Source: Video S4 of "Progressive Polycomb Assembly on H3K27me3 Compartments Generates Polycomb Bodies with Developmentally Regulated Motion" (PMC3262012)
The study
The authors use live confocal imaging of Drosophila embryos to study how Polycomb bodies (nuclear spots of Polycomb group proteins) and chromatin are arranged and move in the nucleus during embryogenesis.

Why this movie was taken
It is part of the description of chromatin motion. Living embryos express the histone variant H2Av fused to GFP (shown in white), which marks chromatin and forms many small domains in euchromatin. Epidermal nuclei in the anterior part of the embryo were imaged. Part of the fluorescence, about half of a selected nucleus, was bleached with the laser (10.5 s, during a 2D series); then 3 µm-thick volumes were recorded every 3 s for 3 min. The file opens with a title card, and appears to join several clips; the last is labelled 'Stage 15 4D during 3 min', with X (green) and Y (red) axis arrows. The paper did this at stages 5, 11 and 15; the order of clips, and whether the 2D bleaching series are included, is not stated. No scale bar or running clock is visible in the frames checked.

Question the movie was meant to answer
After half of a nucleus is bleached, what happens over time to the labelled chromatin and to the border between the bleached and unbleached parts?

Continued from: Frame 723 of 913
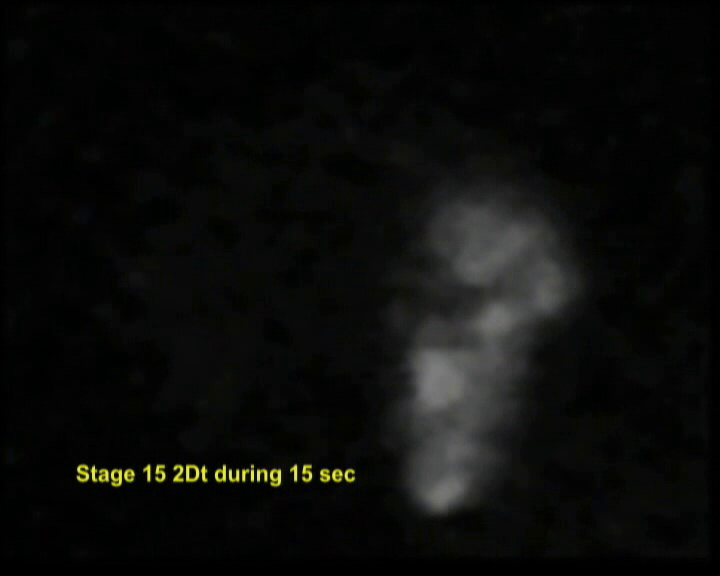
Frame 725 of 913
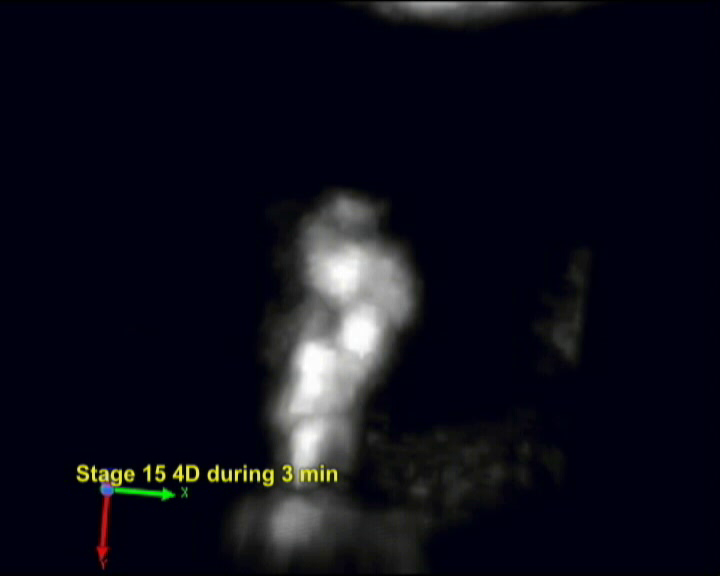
The stage 15 chromatin has not reorganised here; the recording has switched to the rendered 3 µm volume, which gives the starting state for the 3-minute series. It is very probably the same nucleus, because the spared H2Av-GFP chromatin still runs in the same order: hooked domain, joining focus, middle domain and edge focus. As at stage 11, the layout survives the switch, which suggests little rearrangement between recordings.

Through depth, these domains form a compact chain. The joining focus, weak in the single plane, is now among the brightest, so most of it probably lies above or below that plane. The core of the hook is also strong, perhaps from heterochromatin or overlapping fibre.

Bleached chromatin is invisible, partly through display contrast. Dim material already fringes the border and partly fills the notch, so only further spread should count as mixing. Labelled chromatin beyond both ends of the strip probably belongs to neighbouring nuclei, which can now help separate tissue drift from nuclear movement.

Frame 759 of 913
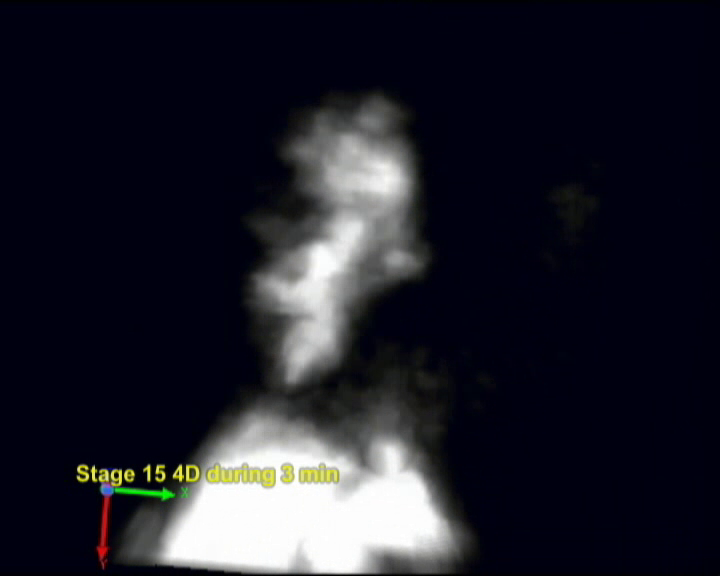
The stage 15 nucleus moves in two quick lurches toward its hook end, each covering about a quarter of the strip's length, with a slow partial return between them, while its labelled chromatin deforms without mixing. The neighbour beyond the edge focus comes into view as the one past the hook leaves, so the epidermis or whole embryo is probably shifting, not this nucleus alone. That unbleached neighbour is far brighter than the spared strip, consistent with the strip having lost fluorescence.

The H2Av-GFP domains keep their order along the strip. The joining focus merges with the middle domain into an oblique bar, and the hook's core spreads into a looser mass. A small domain comes to jut from the outer flank, the one away from the bleached part; tilt bringing spared chromatin into view from another depth could expose it, or local extension. Smaller projections along the border itself change shape but stay close to the strip.

The bleached part stays black. Faint grainy patches lie only beyond the opposite flank, at the field edge and near the bright neighbour, so they probably belong to other nuclei and not to bleached chromatin. Histone refilling is not evident.

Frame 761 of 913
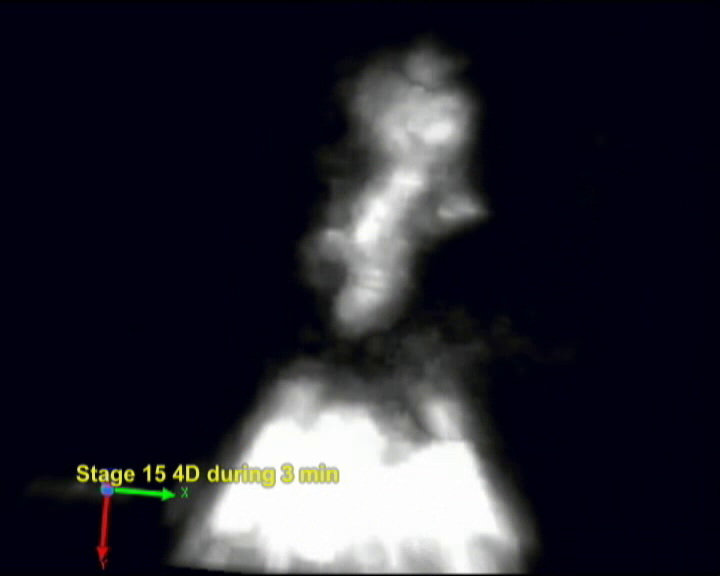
The stage 15 nucleus makes another abrupt lurch, and its spared chromatin travels almost as a unit. The whole strip shifts away from the bleached side and along its length toward the hook in one step, by more than a quarter of its length. The saturated neighbour beyond the edge focus moves the same way, so the epidermis or whole embryo probably moved. Head involution or an early body movement could cause such a jump, though stage or mount movement is also possible.

The H2Av-GFP domains keep their order despite this displacement. The oblique bar straightens, a thin dim loop around a pocket stands out along its bleached border, the edge focus changes from pointed to blunt, and the small domain jutting from the outer flank becomes wedge-shaped. Strain or tilt could contribute, but stripes across the edge focus suggest that motion during scanning distorted its shape.

The bleached part stays dark, so neither mixing nor histone refilling is evident.

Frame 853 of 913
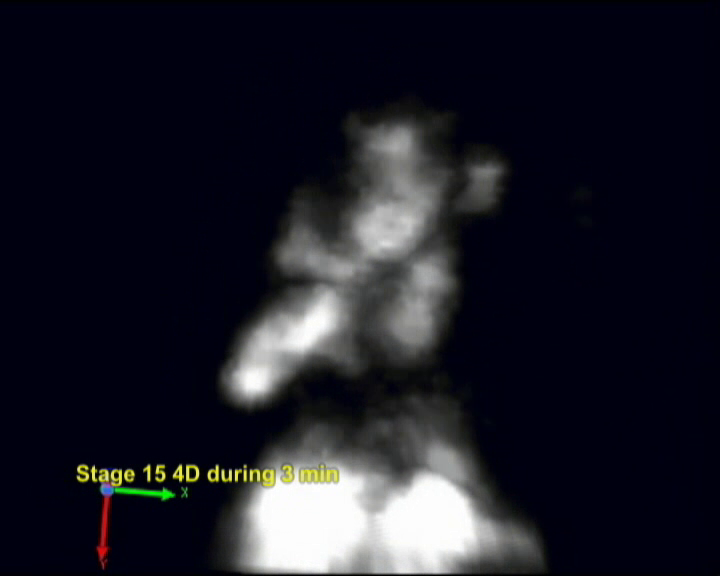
The stage 15 nucleus drifts and turns while its labelled region opens out, the largest change of outline in this series. It moves back along its length, away from the hook end, reversing the last lurch's direction. The neighbour shifts the same way, so tissue or embryo movement probably drives this.

The bar ending in the edge focus swings toward the bleached side, mainly over about 20 s in mid-interval, and the long axis of the labelled region turns by roughly 30°. The neighbour does not visibly swing, so this nucleus itself probably rotates or bends.

On the outer flank, away from the bleached part, several H2Av-GFP domains appear early, alongside the earlier wedge. They gather into a second arm across a dim pocket, with one focus separate near the hook end. Because they lie opposite the bleached part, they need not have crossed the border: the nucleus probably rolled or tilted and brought spared chromatin into the slab from another depth, although local unfolding cannot be excluded. Histone exchange should give a diffuse haze, not discrete domains.

The border itself changes outline, with small domains standing out along it, but farther into the bleached side there is no clear refilling.

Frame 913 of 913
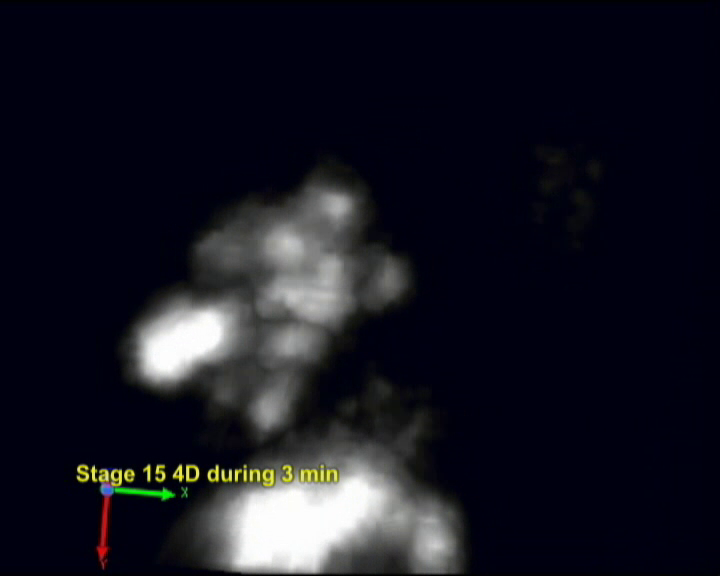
The stage 15 nucleus turns a little further as a body, and its spared chromatin mostly turns with it. Around mid-interval it steps sideways, toward the bleached side. The neighbour shifts the same way, though less far, so tissue or embryo movement probably carries both. Within that drift, the bar's bearing changes by about 15° net, in the same sense as its earlier swing, but it swings partly back on the way, and the second arm and separate focus also change bearing. That suggests nuclear rotation with wobble, though bending and tilt in depth remain possible.

The H2Av-GFP domains also crowd together along the strip: the bar shortens by about a quarter into a saturated mass and the second arm breaks into foci. Tilt that overlaps domains in depth explains this more readily than histone gain, though local compaction could contribute.

A faint patch fluctuates beyond the outer flank at the field edge and does not follow the strip, so it is probably part of another nucleus. The bleached side shows no signal.

Across all three stages, the border deforms and turns, but the bleached chromatin never clearly refills and extensive mixing is not evident. That fits locally mobile, confined chromatin with slow histone exchange; one nucleus per stage cannot rank their mobility.

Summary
Interphase chromatin behaves here as a locally mobile but confined polymer. H2Av-GFP sits in nucleosomes, so bleaching part of a nucleus marks chromatin without removing it. Each stage has a planar bleaching series of about 15 s, then a 3-minute volume series of a 3 µm slab.

At stage 5 (frames 57–341), the unbleached domains shifted, blended and resolved while the blastoderm nucleus drifted with its neighbours. At stage 11 (frames 343–625), compact domains mostly kept their order through the bleach and the following 3 minutes, despite tissue drift. At stage 15 (frames 629–913), the spared strip moved in abrupt lurches (725–761), opened out by frame 853, then turned and crowded together by frame 913.

Much of the apparent rearrangement is probably whole-nucleus movement, tilt or passage through the slab. In the planar series, the bleached part away from the border regained only about 5% of its prebleach signal at stage 5, 2–4% at stage 11 and 1% or less at stage 15, with the stage 5 rise confined to about the first second. Reversible GFP dark states can produce a rise of this kind without histone movement (PMC4169462), so most labelled histone probably stayed in nucleosomes. Times within each series are approximate, because no clock is visible.

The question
The labelled chromatin fluctuates locally but stays largely on its own side, and the border becomes uneven and moves without dissolving. At stage 5 its raggedness reversed (frames 153–341). At stage 11, two small domains appeared beyond it without advancing (439–625). At stage 15 the labelled region changed shape most (725–913), but its second arm appeared on the flank away from the bleached part, so it is better explained by the nucleus rolling or tilting than by chromatin crossing the border.

The movie answers the question partly. Absence of extensive mixing or strong refilling over 3 minutes is well supported. Slight refilling after the first 15 s is not excluded, because the volume display shows weak signal as black. The extent of chromatin motion is also open, because nuclei drift, bright domains saturate and dim ones vanish. One nucleus per stage cannot establish a developmental trend.

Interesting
1. The long axis of the stage 15 labelled strip turned by about 40° in 3 minutes (frames 725–913), mostly after frame 800. Cytoskeletal forces or cell deformation might rotate the nucleus. Confidence is moderate, since tilt could mimic this and the saturated, cut-off neighbour shows translation but could hide its own rotation. Track several bleached marks in whole-nucleus volumes alongside a lamin marker, with and without microtubule or actin inhibitors.

2. Dense H2Av-GFP masses differ between nuclei: the bleached stage 15 nucleus held one elongated peripheral mass beside a dim pocket (frame 629), the stage 11 nucleus several smaller domains. The authors' unbleached recordings show elongated masses in some stage 11 nuclei and none in some stage 15 nuclei, so this probably reflects the plane imaged and the individual cell as much as development. Confidence in any trend is low. Image HP1a, fibrillarin and a centromere marker in whole nuclei at both stages.

3. The spared chromatin lost about a quarter of its fluorescence at the bleach at all three stages, as far as the pole away from the border (frames 63, 349 and 635). At stage 11, the neighbour level with the spared half lost almost none, while the one level with the bleached half lost more than half. A mobile H2Av pool passing through the laser, or reversible dark states, could explain a loss that does not fade with distance, but laser light spreading within the nucleus remains possible. Confidence is low. Compare H2Av-GFP with H3-GFP, a tag that does not photoswitch and fixed embryos under the same bleach.

